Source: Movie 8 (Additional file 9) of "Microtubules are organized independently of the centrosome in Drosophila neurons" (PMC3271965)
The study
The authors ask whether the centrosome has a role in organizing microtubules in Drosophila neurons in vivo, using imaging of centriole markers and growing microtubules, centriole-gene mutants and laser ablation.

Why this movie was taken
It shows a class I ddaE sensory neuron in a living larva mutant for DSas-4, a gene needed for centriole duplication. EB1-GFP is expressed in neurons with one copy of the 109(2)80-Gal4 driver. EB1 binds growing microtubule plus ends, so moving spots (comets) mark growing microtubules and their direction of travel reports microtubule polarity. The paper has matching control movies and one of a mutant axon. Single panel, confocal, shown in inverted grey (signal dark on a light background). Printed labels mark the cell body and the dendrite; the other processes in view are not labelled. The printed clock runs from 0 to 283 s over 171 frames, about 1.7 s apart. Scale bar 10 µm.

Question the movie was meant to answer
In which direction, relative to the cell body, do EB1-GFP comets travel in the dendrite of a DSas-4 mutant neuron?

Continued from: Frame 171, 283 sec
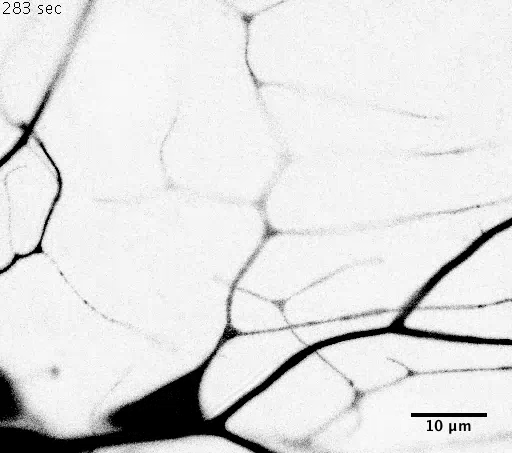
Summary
The ddaE neuron's microtubules keep growing at plus ends, and EB1-GFP marks each growing end until the microtubule pauses or shrinks. Dendrite polarity sets where motors carry cargo. In this DSas-4 mutant, microtubules polymerize throughout a branched arbor, far from the cell body. In the trunk, every clear comet moved toward the cell body. One covered nearly 7 µm by 62 s, a second about 4 µm nearer the cell body, and a third probably grew about 17 µm between 104 and 226 s, past the lower branch point and the crossing branch to near the first branch point. Two more ran proximally at 118 to 163 s and 207 to 260 s. In side branches most comets also grew toward the trunk. On the long branch, one was followed from about 24 to 1.5 µm from its junction between 43 and 257 s. On the uppermost branch, one grew from 8 µm out to the trunk between 109 and 194 s. A few grew outward: on the inner part of the opposite branch at 0 to 83 s and 109 to 146 s, and on the uppermost branch at 100 to 153 s. Trunk comets mostly ran at 0.07 to 0.16 µm/s, and comets in outer branches as slowly as 0.03 µm/s. Focus shifts interrupted the view, but several tracks resumed on course.

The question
Comets in the mutant's main dendrite travel toward the cell body: about six tracks, none outward. Most side-branch comets do too. The exceptions are clear but few: nearly 3 µm and then 2 µm outward on the opposite branch, perhaps one microtubule that paused, and about 1.5 µm on the uppermost branch. A minority of this kind is not peculiar to the mutant: the paper's control movie shows mostly inward comets at 0.11 to 0.17 µm/s, plus one outward trunk comet. Other work puts plus-end-out microtubules in control ddaE trunks at under 5% (PMC3570434) to about 10% (PMC7067398). The movie answers the directional question for this neuron. Whether polarity is independent of centrioles is answered only partly: centriole loss is not shown, and this is one cell.

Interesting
1. The opposite branch has two polarities: comets beyond its fork grow inward, those between fork and trunk grow outward, so plus ends converge on the fork. The directions are clear; the cause is not. In other work γ-tubulin concentrates at ddaE branch points (PMC7067398), so local nucleation near the trunk junction could send some plus ends outward. Imaging γ-tubulin with EB1 in this branch, in control and mutant, would test it.

2. One plus end in the long branch probably grew more than 22 µm in over three minutes, slowly at first and then near 0.12 µm/s. Catastrophe may be rare in these branches, perhaps through stabilizing proteins. I am fairly sure it is one comet, because the track is nearly continuous. Fast volumetric imaging of control and mutant neurons would measure run length and catastrophe rate.

3. Some EB1-GFP spots never move, notably on the fine branch beside the cell body, which probably belongs to a neighbour. They could be swellings, stalled ends or protein accumulations. Their immobility is clear; their nature is not. Co-imaging a cytoplasmic fluorophore, photobleaching and a membrane marker would separate these and settle which cell owns the branch.

